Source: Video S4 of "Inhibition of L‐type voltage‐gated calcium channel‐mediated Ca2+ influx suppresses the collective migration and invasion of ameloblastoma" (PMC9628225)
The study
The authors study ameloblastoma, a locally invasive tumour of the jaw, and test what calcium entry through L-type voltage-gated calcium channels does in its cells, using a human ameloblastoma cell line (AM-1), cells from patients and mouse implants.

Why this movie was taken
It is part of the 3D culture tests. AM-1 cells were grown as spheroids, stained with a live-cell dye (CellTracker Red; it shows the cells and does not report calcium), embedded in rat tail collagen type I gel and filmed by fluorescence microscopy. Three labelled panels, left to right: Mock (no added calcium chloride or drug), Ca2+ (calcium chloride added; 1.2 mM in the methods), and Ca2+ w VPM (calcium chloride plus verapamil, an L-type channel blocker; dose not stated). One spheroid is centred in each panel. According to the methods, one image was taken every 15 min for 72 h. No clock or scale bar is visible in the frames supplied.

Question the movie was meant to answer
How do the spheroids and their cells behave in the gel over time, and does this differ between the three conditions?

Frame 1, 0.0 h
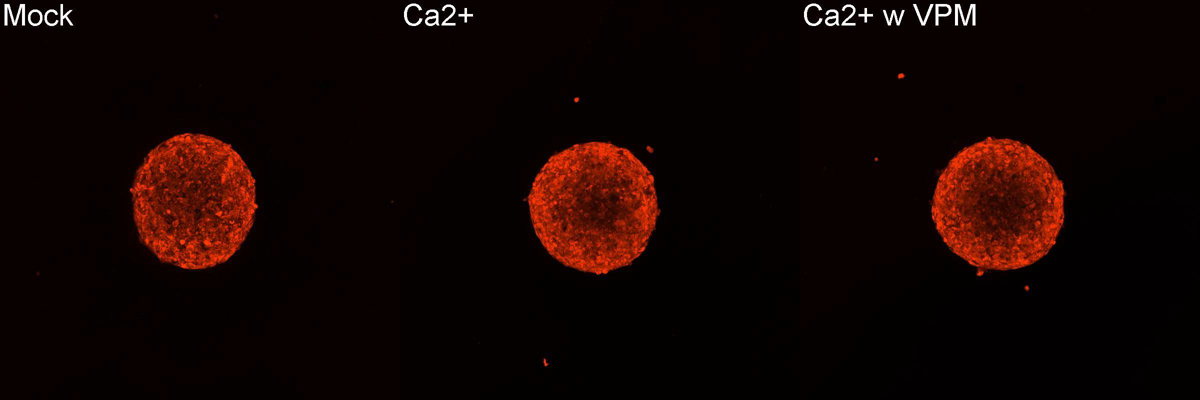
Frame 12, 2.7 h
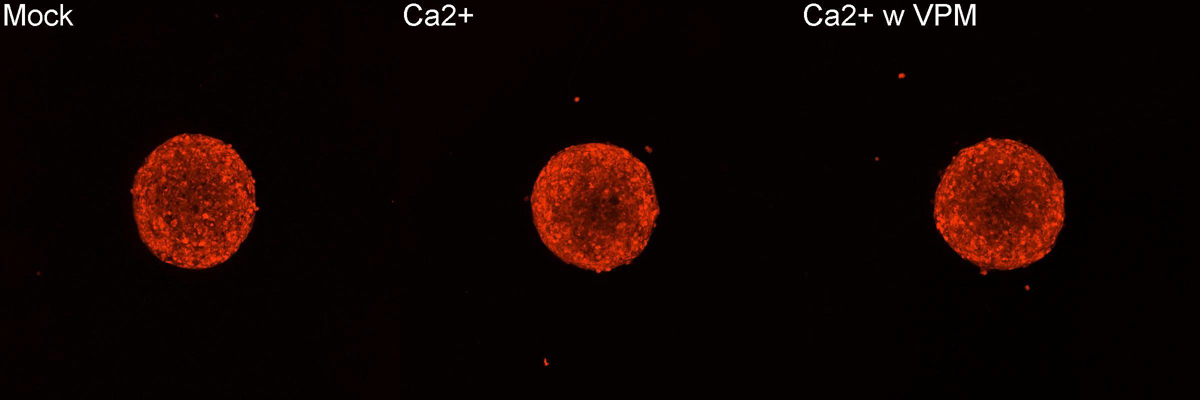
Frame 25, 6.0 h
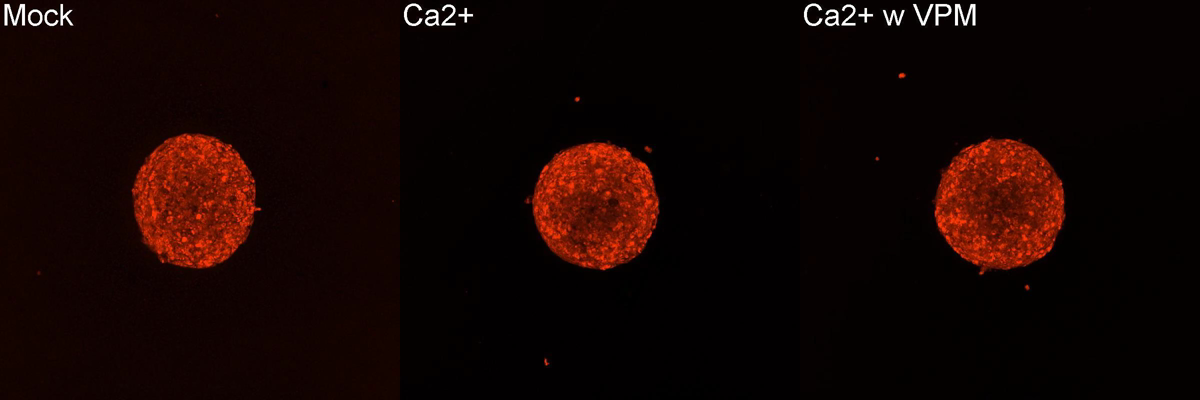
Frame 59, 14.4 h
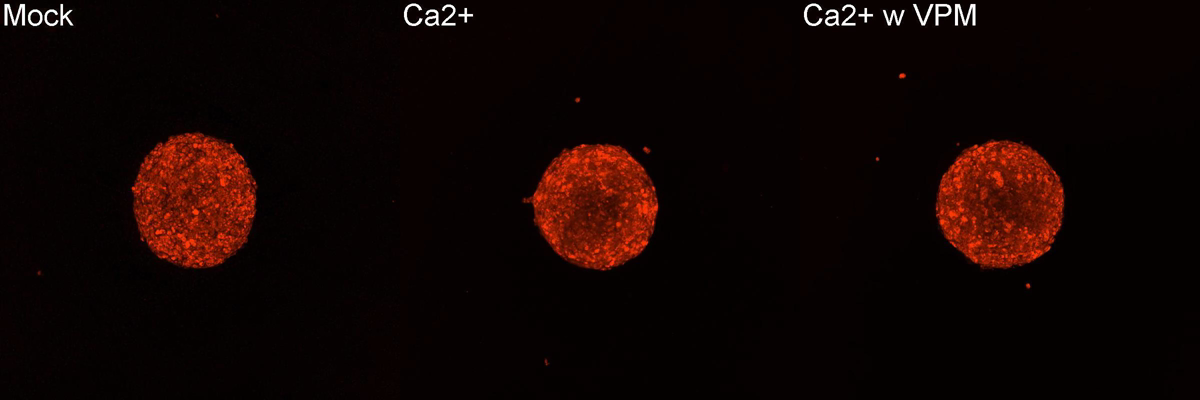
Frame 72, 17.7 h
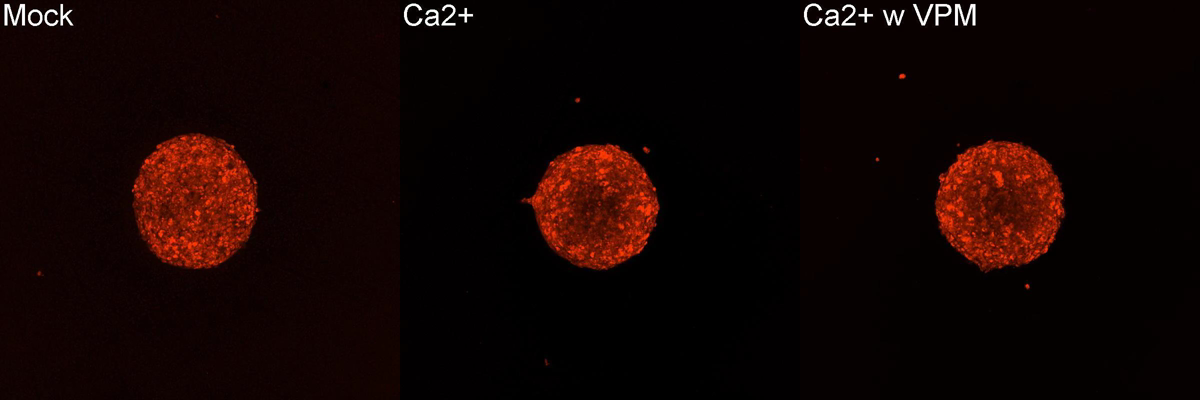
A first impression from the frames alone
The longest invading strand grows from a rim site already marked at time zero, which retracts and re-fires at the same place. Frames: a cell-sized projection is already present at this rim position in the first frame. It lengthens unevenly to 22.4 h and is gone by 26.7-26.9 h. A strand then reappears at what looks like the same position and direction by 28.7 h and becomes the longest cord of the movie. The notes treat the retraction and the later strand as separate events. Inference: the site may keep a memory, either a leader-competent cell that stays at the rim or a track of aligned or cleaved collagen left by the first attempt. Established from other systems: cells can follow tracks made in collagen. If this holds, the failed cone was preparation for invasion, and a surface irregularity from embedding may choose where invasion starts.

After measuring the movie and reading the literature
Tumour strand regrows where a cell pulled back
In one calcium-treated ameloblastoma spheroid, the longest invading strand grew where a cell had poked into the gel from the start and pulled back; a cell came out again on the same line, quickly reached about the old end point, and only later went further, which could mean that an empty path was left in the gel, though the gel itself was not imaged.

First, what could not be tested. Collagen was not imaged, cells cannot be followed inside the mass, and only one calcium spheroid was filmed in this movie. The reuse of place is seen; its cause is not.

The observation holds. A cell-sized projection sits on the left rim of the calcium spheroid in the first frame, makes small excursions for nearly a day and reaches 20 px beyond the rim at 23.4 h. In two frames its rounded tip cell falls back; a stub lingers and the rim is smooth at about 27 h. Within an hour a bump forms, a single elongated cell is outside one frame later, and a cone fills in behind it. This becomes the longest cord.

The tip lies on the same line before and after, 175.8 and 175.9 deg, while nearby debris barely moves. The returning cell reaches the earlier end point within about 1 px at three thresholds and passes it only about two hours later. It covers 14 px in 30 min; no advance into new gel up to frame 226 exceeds about 4-5 px in 30 min. Between visits the outer path is dark. A second site at 156 deg also goes out, back, and out on the same line. There the return is only slightly faster than the first outing and slows gradually. So line reuse is 2 of 2 sites examined in this spheroid; fast refill with exact end point is 1 of 2.

Counts that go against the claim: over all panels and Video S5, only 2 of 5 vanished projections clearly returned on their line. A Mock bump and an S5 strand did not, and a verapamil lobe came back about 9 px away.

I favour a blind tunnel or aligned track in the gel. A resident leader patch is a live rival, since a bright base stays in place; a weak spot from embedding is another. That surface irregularities choose where invasion starts is clear only for this site: 5 of 8 early bumps gave no early strand, and the general test is mixed.

The paper reports only end-point distance and area. Its Fig. 4C 0 h images appear swapped relative to the movie. The nearest known work shows single cells opening lasting channels by protrusion and retraction in plastic gels. What is left as new is a collective strand resuming on an abandoned path. Collagen imaging across the retraction, in many spheroids, would decide it.

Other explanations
(1) A leader-competent cell or patch stays at the rim and fires twice: about 0.30. For: bright base persists; the same cell could go out, in and out. The matching end point might then be the reach of a similar cell and tether rather than the end of a tunnel; against that, the two sites stop at different lengths (about 20 px and about 13 px beyond the rim). It does not by itself predict the fast run. It can coexist with a track. (2) A pre-existing weak spot or aligned fibres from embedding steer both attempts: about 0.18. For: a projection is present in frame 1, and the three strand sites at frames 90-96 (62, 78, 178 deg) lie within 2 deg of early bumps (62, 76, 176 deg), 3 of 8 bumps. Against: 5 of 8 bumps gave no early strand; with the 176 deg site removed, rotation-test p was 0.006 at frames 90-96 but 0.083, 0.022, 0.467 and 0.167 in the four later windows. Fixed outline shape also correlates with itself in Mock (p 0.006), so even the low values prove little. (3) Chance: for +/-3 deg, p about 0.017 for one event and about 0.14 if any of nine later strands could have landed there; two cases make it less likely: about 0.05. (4) Focus change or threshold artefact: about 0.02; the fall-back is seen over several frames and holds at three thresholds.

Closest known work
Nearest, PMC6175826 (opened in passages): single MDA-MB-231 cells in plastic hydrogels cycle protrusion and retraction, densified matrix persists after a protrusion retracts, and cells then migrate through opened channels. Same: extend, retract, then use the opened space. Differs: single cells, alginate-based gel, matrix imaged. What is left as new here: a collective spheroid strand resuming on the line, and at one site from the end point, of an abandoned cell-scale projection in collagen. PMC8257581 (opened in passages): on patterned surfaces cells leave long-lived footprints, run within visited ground and reverse at its edge. Same: behaviour changes at the edge of visited ground. Differs: surfaces, not 3D gel or spheroids. Openings only, not read: PMC5715246 (AM-1 collective invasion with fibroblasts), PMC10605924 (long protrusions from spheroids), PMC9110550 and PMC10729874 (ready-made collagen channels). Endothelial guidance tunnels are a lead from memory; searches 30 and 38 did not return that paper.

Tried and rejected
A whole-body rotation correction gave about 10 deg by frame 109, but sectors disagree (about -3 to +23 deg in the Ca2+ panel), so rim cells stream and no single correction is valid; the refutation test 'site moves after rotation correction' is therefore only answered in the gel frame. The test of whether early bumps predict later strands came out mixed and is confounded by fixed outline shape. Flickering episodes near 62, 118, 238-246 and 330 deg were flagged automatically but not inspected one by one and are not in the count. Repeated frames and gel drift as causes were rejected. A third debris speck near the rim gave noisy positions because the spheroid edge entered its window.

